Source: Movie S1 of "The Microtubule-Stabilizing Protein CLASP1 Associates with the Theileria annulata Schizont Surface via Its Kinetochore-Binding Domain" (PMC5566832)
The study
The authors work on Theileria annulata, a parasite that lives in the cytoplasm of bovine white blood cells and transforms them. They study how it interacts with the host cell's microtubules, here through the host microtubule-stabilizing protein CLASP1, using live imaging, immunofluorescence and protein-binding assays.

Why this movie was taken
It is the uninfected comparison for a movie of infected cells. The cells are BoMac, an SV40-transformed bovine macrophage line, without parasites, expressing CLASP1 fused to GFP at low level. The single greyscale channel is taken to be GFP-CLASP1 fluorescence; microtubules and DNA have no separate label in view. There is one panel, with one whole cell near the centre and parts of others at the edges. The caption says images were taken every 2 s for 2 min; the file holds about 109 distinct frames, more than this predicts, so the time per frame is uncertain. No clock or scale bar is visible in the two frames checked.

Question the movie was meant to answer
Where is GFP-CLASP1 in a living uninfected macrophage, and does its signal move or change over time?

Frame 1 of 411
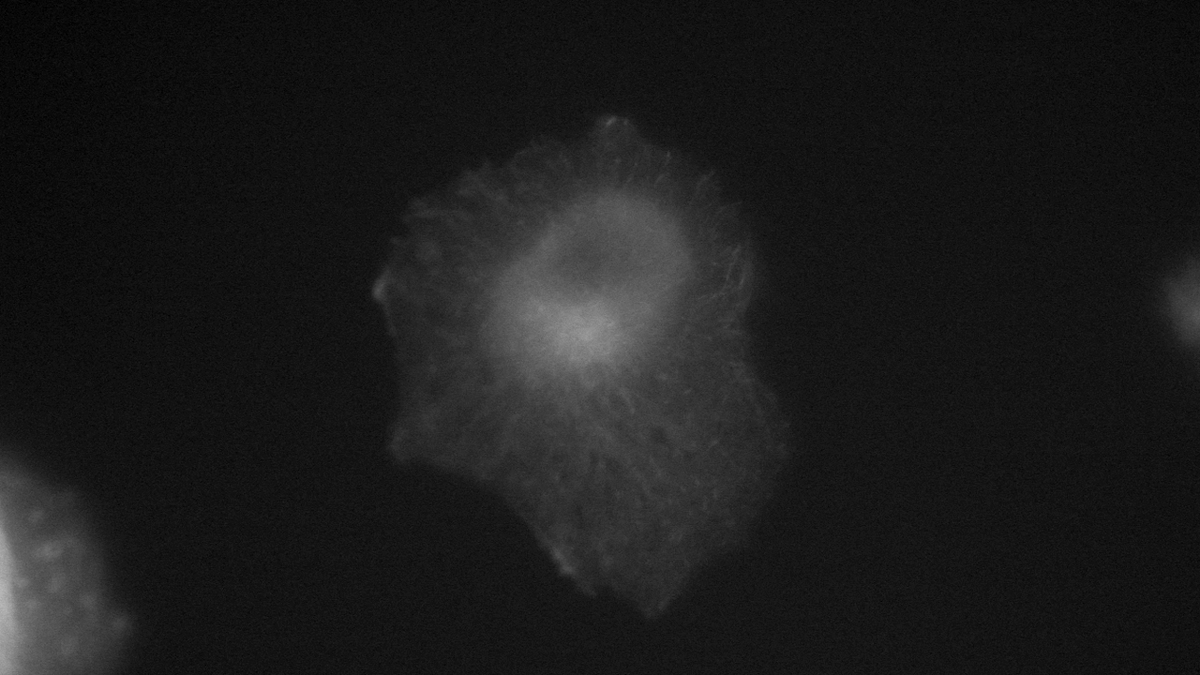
This macrophage appears to be in interphase, with its GFP-CLASP1 arranged as expected on a radial microtubule array. Microtubules usually grow outward from the centrosome and Golgi, plus ends leading, and switch between growth and shrinkage. In other mammalian cells CLASP1 rides growing plus ends, stabilizes microtubules near the cell edge and acts at the Golgi (PMC6373834). EB proteins bring CLASPs to the tip, where they suppress catastrophe and promote rescue; for CLASP2 this was shown to work without its TOG domains binding free tubulin (PMC6035287).

Here the cell is spread and flattened, with an intact oval nucleus whose middle is dimmer than its surroundings. GFP-CLASP1 is strongest in one patch beside the nucleus, probably the centrosome and Golgi region, although the greater cell thickness there adds out-of-focus light. From this patch, faint fibres and short streaks fan into the thin cytoplasm, clearest near the margin beside the nucleus, consistent with CLASP1 on microtubule ends and distal lattice. A diffuse haze suggests a soluble pool, and a few edge protrusions are brighter.

Low expression matters: in neuroblastoma cells GFP-CLASPs stay on tips when scarce but coat and bundle the lattice when abundant (PMC6373834). One frame cannot show growth; streaks that advance outward would indicate plus-end tracking, while fixed ones would suggest lattice or cortical binding.

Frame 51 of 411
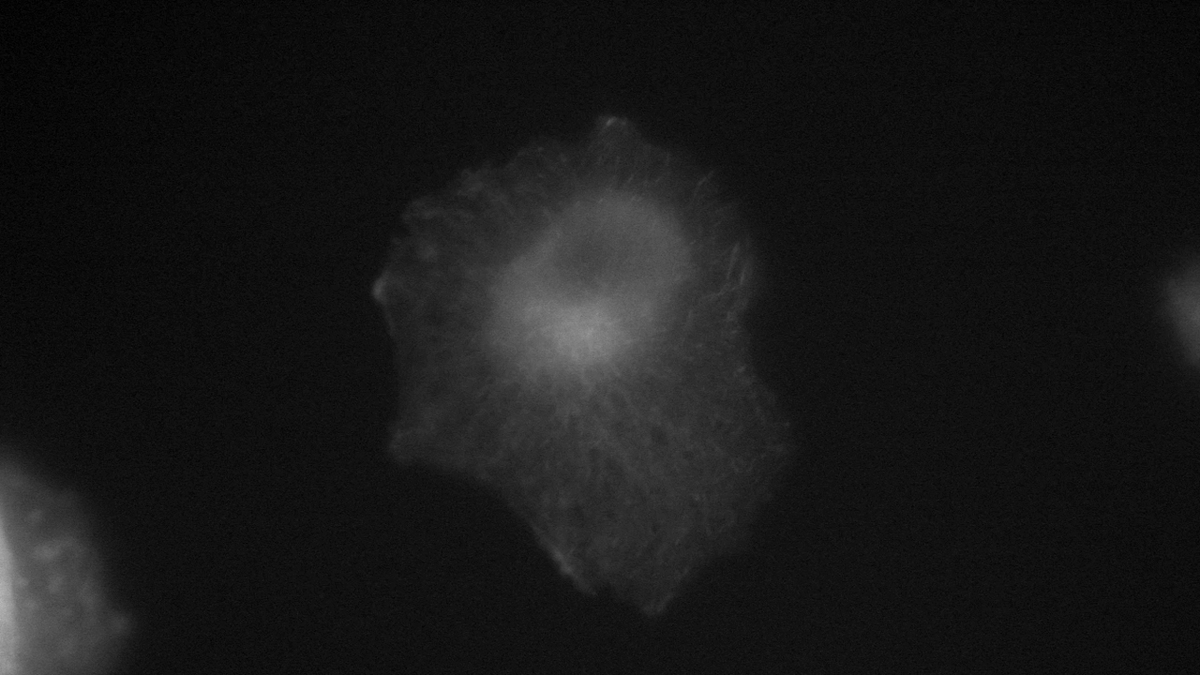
The macrophage is growing microtubules outward from the perinuclear centre, and GFP-CLASP1 rides their plus ends. Among the fixed fibres, faint short streaks in the thin cytoplasm shift away from the patch from one image to the next, as tip comets would; they are much easier to see as motion than in any single frame. Motion in the opposite direction is rare, as expected when plus ends point outward and CLASP1 marks ends that grow rather than shrink. The typical advance is about one-fiftieth of the nuclear width per image. Individual comets are only just above the noise, so the outward drift of the whole population is the firmer evidence.

Against this traffic, the perinuclear patch, the edge protrusions and the cell outline stay in place. Near the margin beside the nucleus, a small group of elongated streaks also stays put. These are probably CLASP1 on more stable distal microtubule segments or at cortical sites, a second pool distinct from the travelling tips, although membrane folds could look similar. The slight overall dimming, shared by the background, is more likely bleaching or an illumination change than CLASP1 loss.

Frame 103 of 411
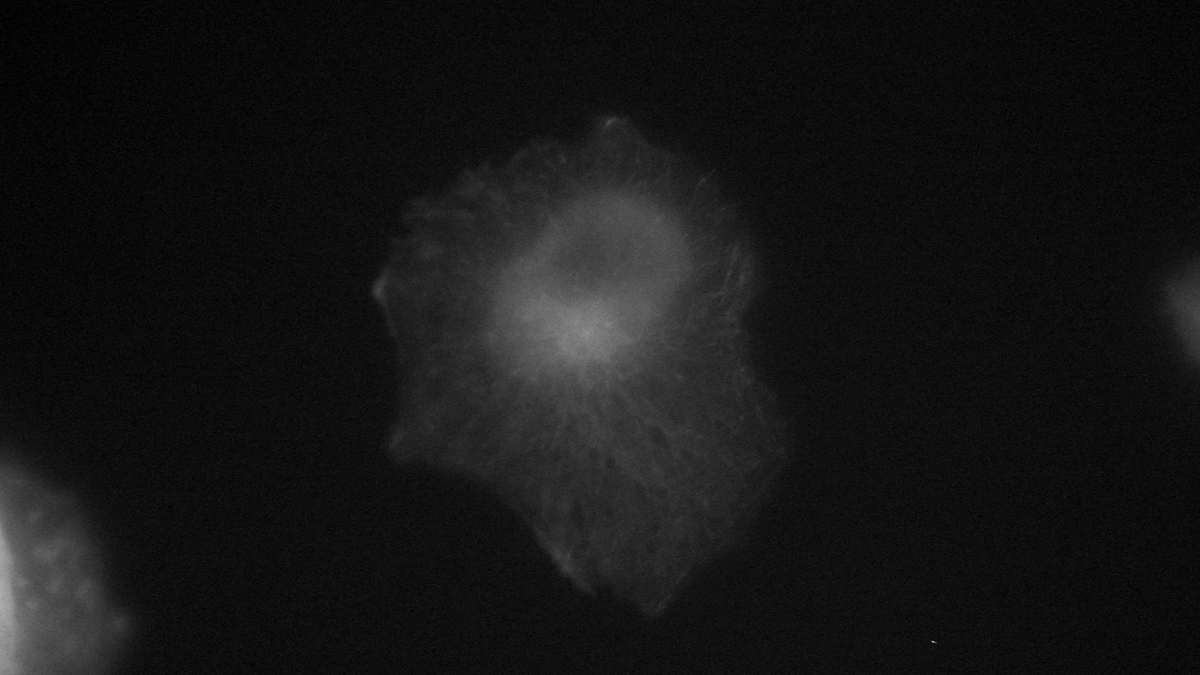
The macrophage keeps its plus ends growing outward while the overall GFP-CLASP1 distribution stays at steady state. CLASP1-marked tips continue to move away from the perinuclear centre, and this outward drift appears on every side of the cell, into the broad lobe as well as toward the margin beside the nucleus. That is what a radial array with its plus ends facing the cortex should do. The patch and protrusions hold because the centre and the cortex stay put while tips move between them, and loading and loss of CLASP1 are probably balanced.

The streaks near the margin beside the nucleus keep their places and most of their shape, including a small hook at their inner end, over the roughly 10-15 s this interval covers. Tips moving at the rate seen elsewhere would have crossed several streak widths in that time, so this group probably marks lattice or cortical binding, not freely advancing ends.

Small dark gaps among the fibres stay in place. They probably mark organelles that exclude soluble CLASP1, and microtubules grow between them.

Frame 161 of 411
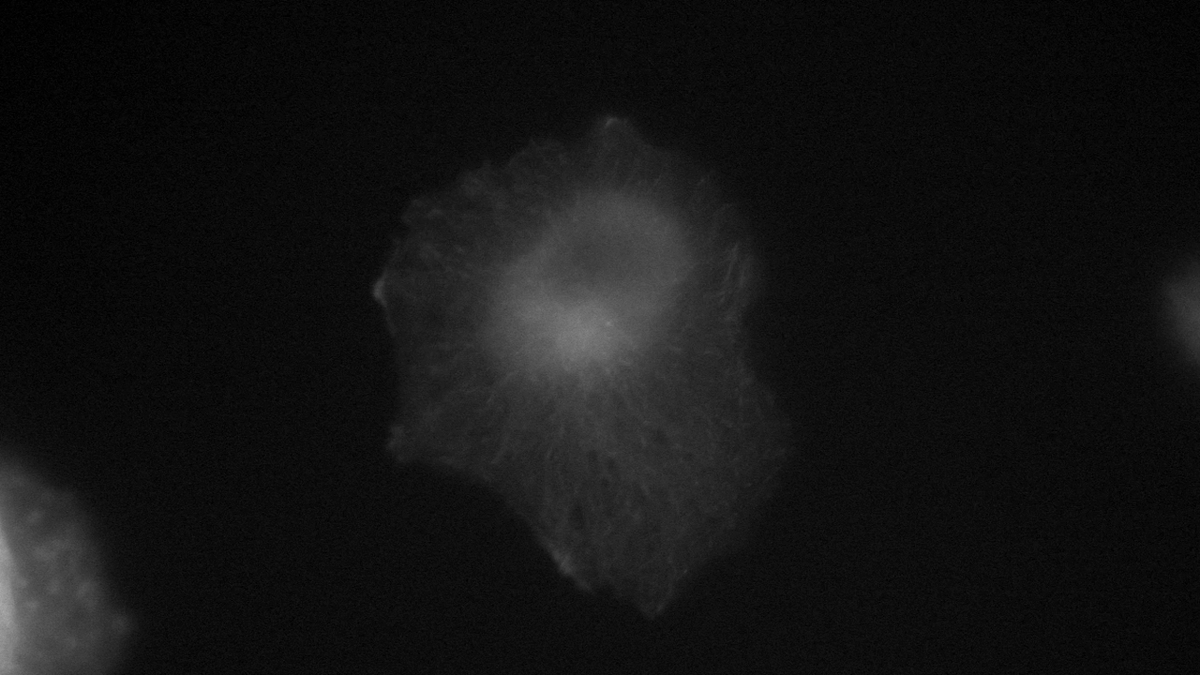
The macrophage continues to extend CLASP1-tipped microtubules from the same perinuclear centre, and some tips are now bright enough to follow one by one. In the broad lobe a short bright streak advances outward beside one of the dark gaps, changing heading slightly as it goes, as a growing end tracked by CLASP1 would. Others move out on the opposite side of the cell and between the patch and the concave edge, where short, slightly wavy streaks stand out. Much of the changing fine pattern is therefore plus ends passing through, with bending and small focus shifts adding to it. Persistent growth fits CLASP1's known role in preventing catastrophe, though this movie cannot say how the microtubules would grow without it.

The streaks at the margin beside the nucleus persist in the same zone, in contrast to the moving tips, which strengthens the case for longer-lived CLASP1 binding there. Edge protrusions also keep their signal, and the outline barely moves, so the cell is neither spreading nor retracting appreciably.

A small spot near the side of the patch is clearest at the end. It has kept its position while brightening and dimming, so it is not a growing tip; a centrosome or Golgi-associated focus is possible, but without another marker its identity is open.

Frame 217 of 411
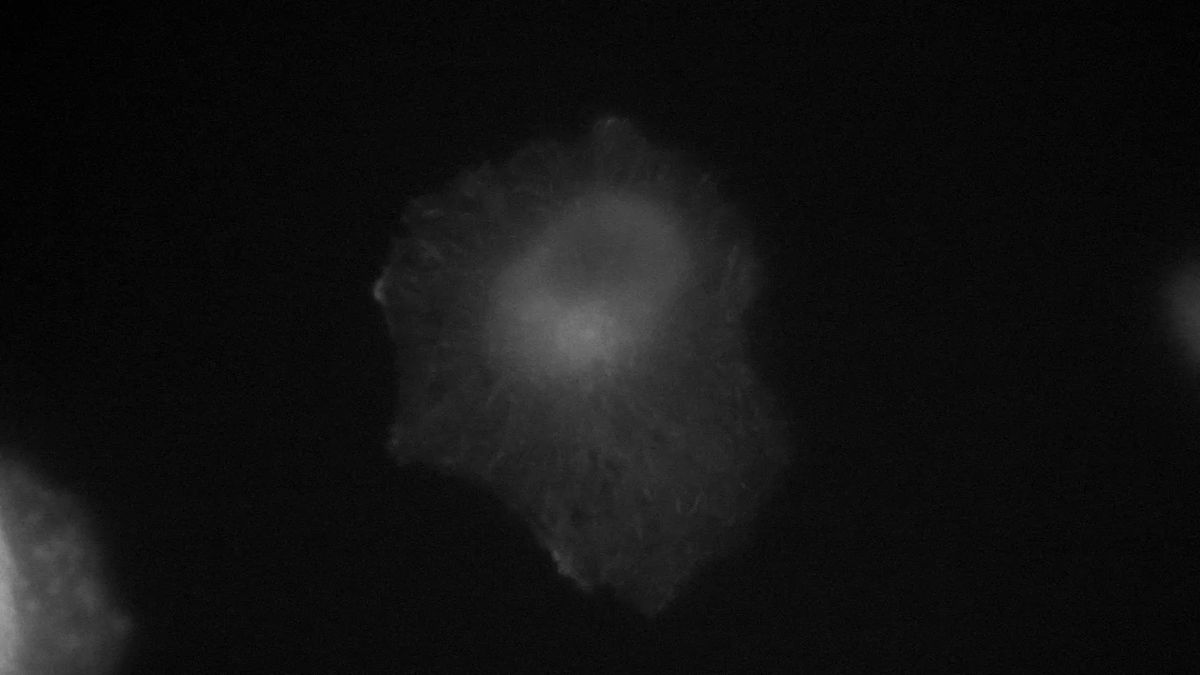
The macrophage's plus ends are now at their easiest to see, with CLASP1-marked tips advancing through the outer cytoplasm on several sides. In the broad lobe a bright short streak travels outward over about eight successive images, and another follows a neighbouring path nearer the patch. The short separate streaks far from the nucleus, in the lobe and on the side of the brightest protrusion, are therefore probably growing ends approaching the cortex, where CLASP1 is known to help stabilize them. Most of the movement that can be followed is outward, so shrinking ends are either brief or carry little CLASP1.

Fibres close to the patch and the fixed streaks at the margin beside the nucleus both lose contrast, while the brightest protrusion sharpens slightly. Opposite changes in separate parts of the cell are more likely a small focus shift than CLASP1 moving between them. The margin streaks stay in their places.

The small spot in the patch dims again without moving. A fixed structure that fluctuates or drifts out of focus explains this better than a passing tip.

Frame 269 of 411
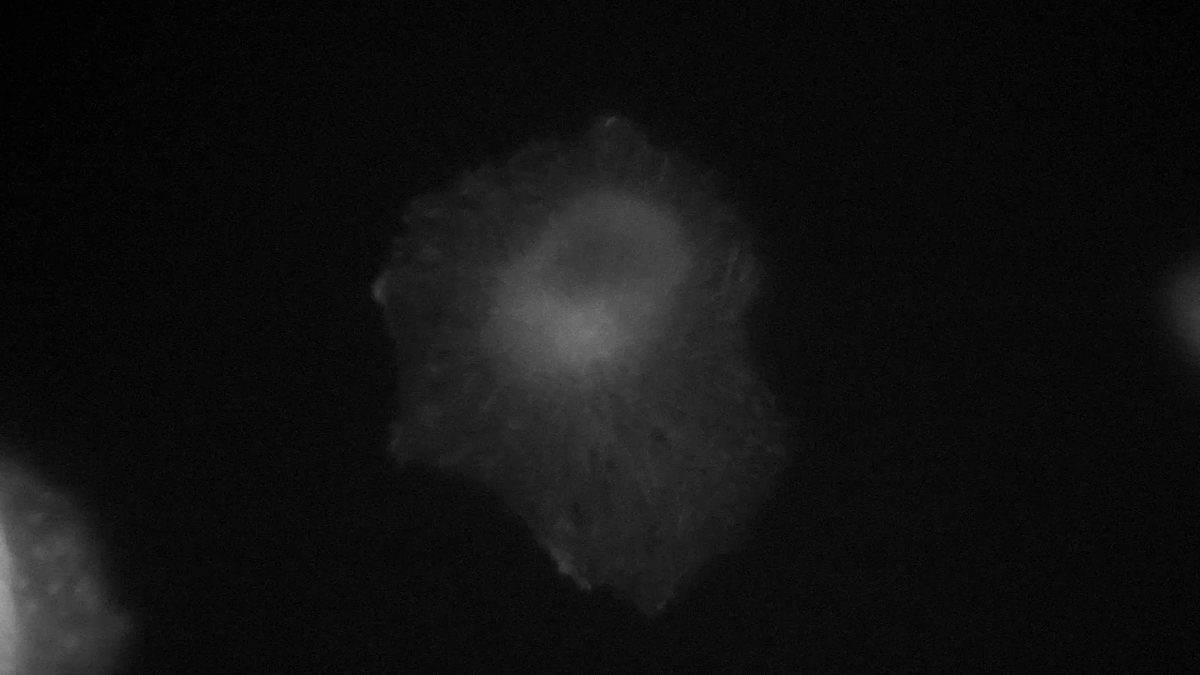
The macrophage goes on growing microtubules outward, with CLASP1-marked tips still leaving the perinuclear centre for the periphery. Some advance faster than the typical tip earlier on, one of them passing close to a dark gap in the lobe. Individual tips are harder to pick out as the GFP dims, but the population still moves outward with almost no reverse motion.

The streaks at the margin beside the nucleus, faint at the start, become distinct again as a few nearly parallel segments in the same positions. The fibres near the patch regain some contrast at the same time, so a return to better focus explains this more simply than CLASP1 reloading, and the same segments probably persisted throughout. Short streaks elsewhere look weaker in the final frame, but that frame is smoothed, and the lobe keeps its fine contrast in the sharper frames before it.

The perinuclear patch, cortical protrusions and outline persist, and the dark gaps in the lobe stay roughly in place, consistent with slow-moving organelles.

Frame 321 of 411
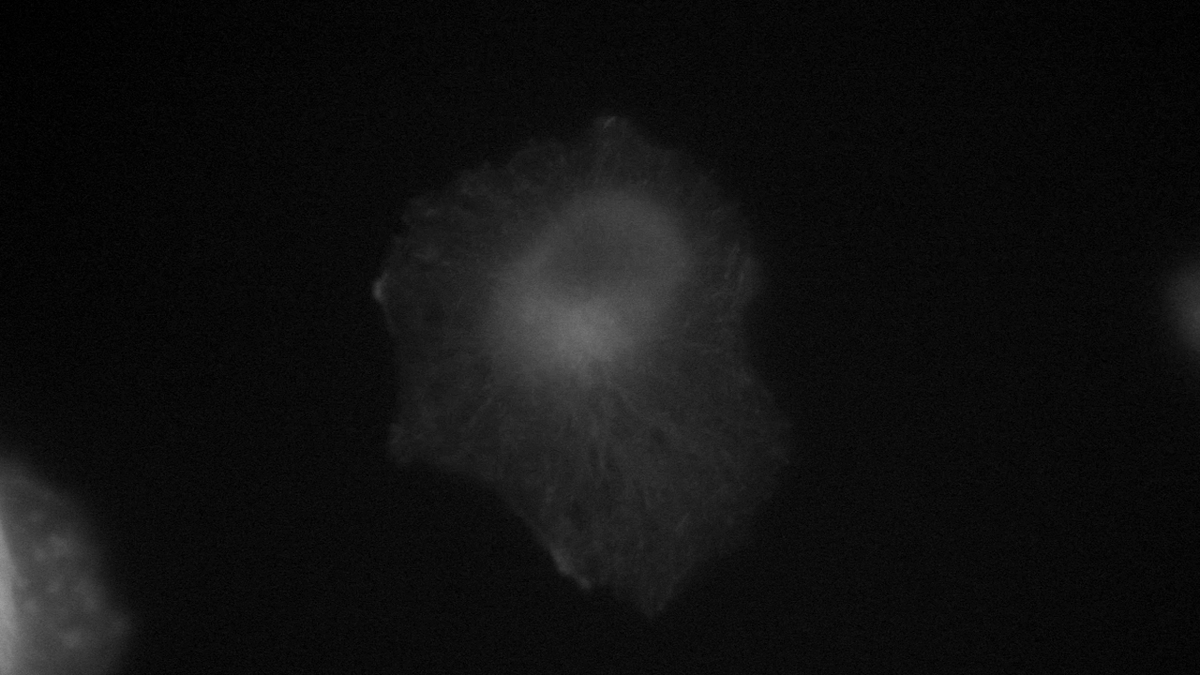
The macrophage still organises its microtubules from the perinuclear centre and keeps extending them, with CLASP1-marked tips moving outward in the lobe and on the opposite side of the cell. The fan of straight fibres leaving the patch becomes somewhat clearer midway through the interval and eases slightly by the end.

These fibres are longer than the moving streaks and stay in place, so CLASP1, or soluble GFP-CLASP1 squeezed between organelles, probably lies along the array near its origin as well as at tips. Several tips following the same path could also build up a line, and a small focus change would sharpen existing fibres. The gain is modest and does not point to a lasting shift from tips to lattice.

The marginal streaks beside the nucleus persist but end more broken along their length, consistent with CLASP1 exchange or microtubule turnover within a retained zone. The perinuclear patch dims slightly, more likely from bleaching than from CLASP1 moving onto fibres. Cortical protrusions and the outline hold.

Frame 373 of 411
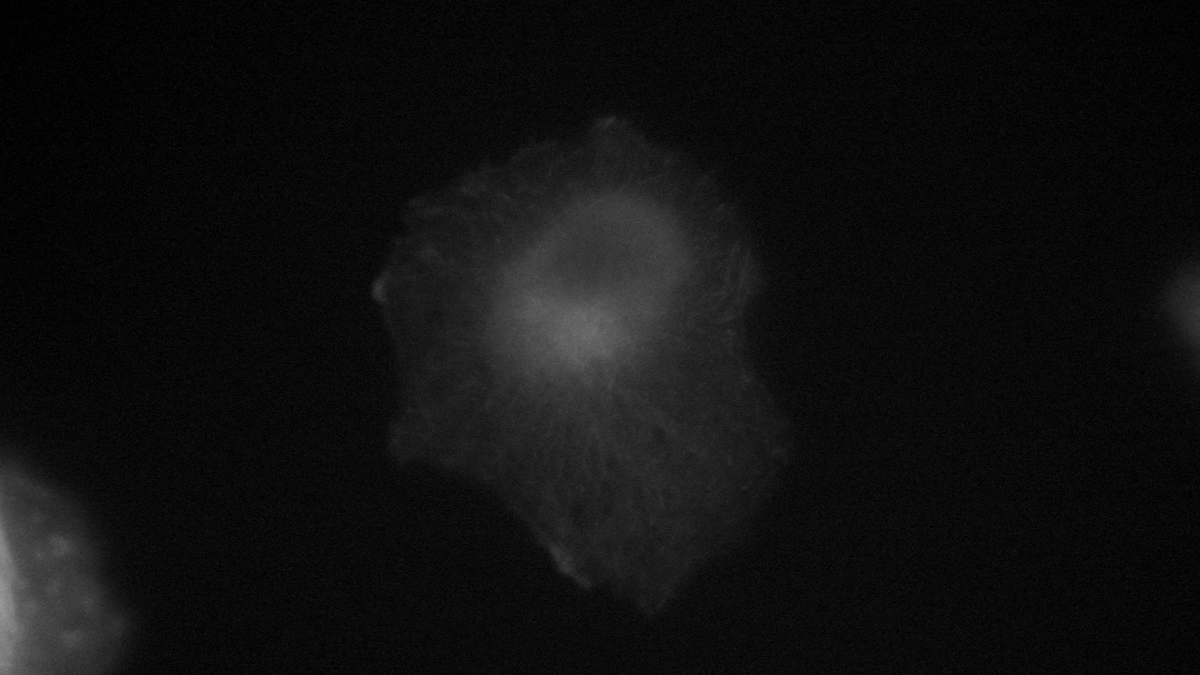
The macrophage keeps its radial array and its outward plus-end growth, with CLASP1-marked tips still advancing through the lobe and toward the opposite edge. One short bright streak in the lobe can be followed for several images, so the cell continues to extend microtubules at much the same rate as at the start. The fibres near the patch vary a little in contrast but show no sustained loss, which argues against CLASP1 leaving the array.

At the margin beside the nucleus the fixed streaks remain. The outer one becomes longer and straighter while the inner one breaks into beads, so CLASP1 binding or the shape of the underlying microtubules is changing inside the zone. Tips also grow toward this margin, and some probably arrive there and are held, as at the cortical sites next to adhesions described in other cells (PMC4995097); no arriving tip is seen to join a streak.

The patch, cortical protrusions and outline hold, with slight dimming probably from bleaching.

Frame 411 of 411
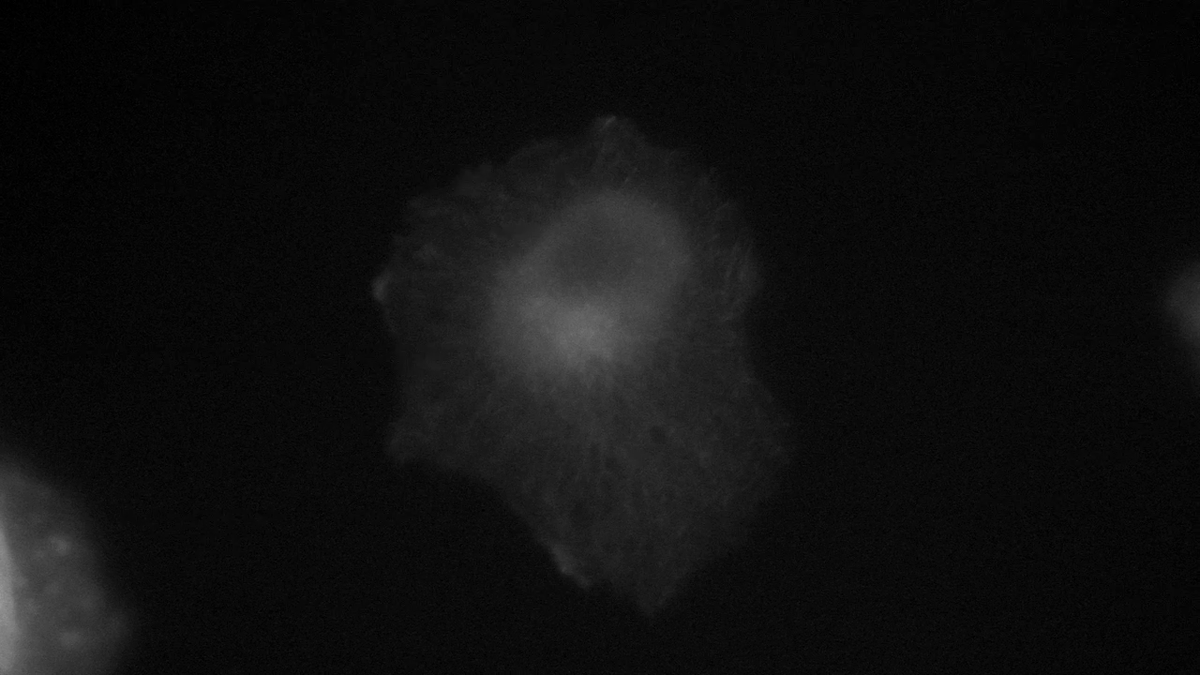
The macrophage ends the movie as it began, with a steady GFP-CLASP1 distribution and plus ends still growing through it. In the sharp images of this last stretch, tips keep moving away from the perinuclear centre, while the patch, the fan of fibres, the cortical protrusions and the outline all hold. Microtubule growth is thus continuous while the array and the cell shape stay constant on this timescale.

The streaks at the margin beside the nucleus stay in their zone with undiminished contrast until the very last frame, which is smoothed and makes them look fainter. The dimming over the whole movie, about a quarter, is equal in the patch, nucleus and lobe, as bleaching would give and redistribution would not.

Without a parasite, then, CLASP1 appears concentrated around the probable centrosome-Golgi region, rides growing plus ends outward, and also occupies fixed sites along the array and near the cortex, beside a diffuse pool that is probably soluble.

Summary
In this interphase macrophage, GFP-CLASP1 rides the plus ends of microtubules growing out from a centre beside the nucleus, and also marks fixed fibres and sites near the cortex, with a haze that is probably soluble protein. In other work, CLASPs suppress catastrophe and promote rescue, stabilizing microtubules at plus ends, the Golgi and the cell edge (PMC6035287, PMC6373834).

The file holds about 42 separate images, each shown for ten frames: about 80 s at the 2 s interval in the caption, or 2 min if they span the stated duration. Throughout, short streaks move outward on every side of the cell, and reverse motion is rare. Single tips are easiest to follow around frames 120-240 (about 25-70 s), especially in the broad lobe. The perinuclear patch, cortical protrusions, dark organelle-like gaps and outline stay in place, as do the streaks at the margin beside the nucleus. Those streaks and the fibres near the patch lose contrast together around frames 200-250 and then recover, probably through focus. The signal falls by about a quarter, equally in patch, nucleus and lobe, as bleaching would give.

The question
The movie answers this well. GFP-CLASP1 is strongest beside the nucleus, lies along faint radial fibres, and is enriched at a few edge protrusions (frame 1 shows this). The assignments to centrosome-Golgi, microtubules and cortex remain inference, because none is separately labelled, and cell thickness adds to the perinuclear signal.

The overall distribution does not move, but part of the signal does. Streaks advance outward from the perinuclear centre, as expected for plus-end tracking; the motion disappears when the order of images is shuffled. The typical advance is about one-fiftieth of the nuclear width per image. If the nucleus is 10-15 µm across, that is roughly 4-8 µm/min, but there is no scale bar. In the companion movie of an infected cell, GFP-CLASP1 sits on the parasite and no outward motion is detectable in the very dim cytoplasm, in line with later work describing near-complete sequestration there (PMC6033098). The contrast suggests the parasite removes CLASP1 from growing host tips.

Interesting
1. Two behaviours coexist: travelling tips, and a group of nearly parallel streaks that stays at the margin beside the nucleus. The fixed group could be a cortical site where CLASP1 captures or stabilizes arriving microtubules, or folds of the cell edge. Its persistence is sure; its cause is not. TIRF imaging with labelled tubulin and EB1, plus FRAP of the zone, would test it.

2. A few edge protrusions stay bright throughout. CLASP1 may be held at cortical platforms beside adhesions, as in other cells (PMC4995097), but membrane folding or local thickness could also brighten them. Confidence is low to moderate. A volume marker, with paxillin and LL5β staining, would separate these.

3. The brighter neighbouring cell at the field edge contains broad, blurred spots, unlike the fibres in the central cell. Some fade while others brighten over the movie. They could be surface folds or ruffles out of focus, GFP-CLASP1 on vesicles or aggregates, or autofluorescent lysosomes. Confidence in any identity is low. Imaging untransfected cells, focusing through the cell and adding a lysosome marker would help.

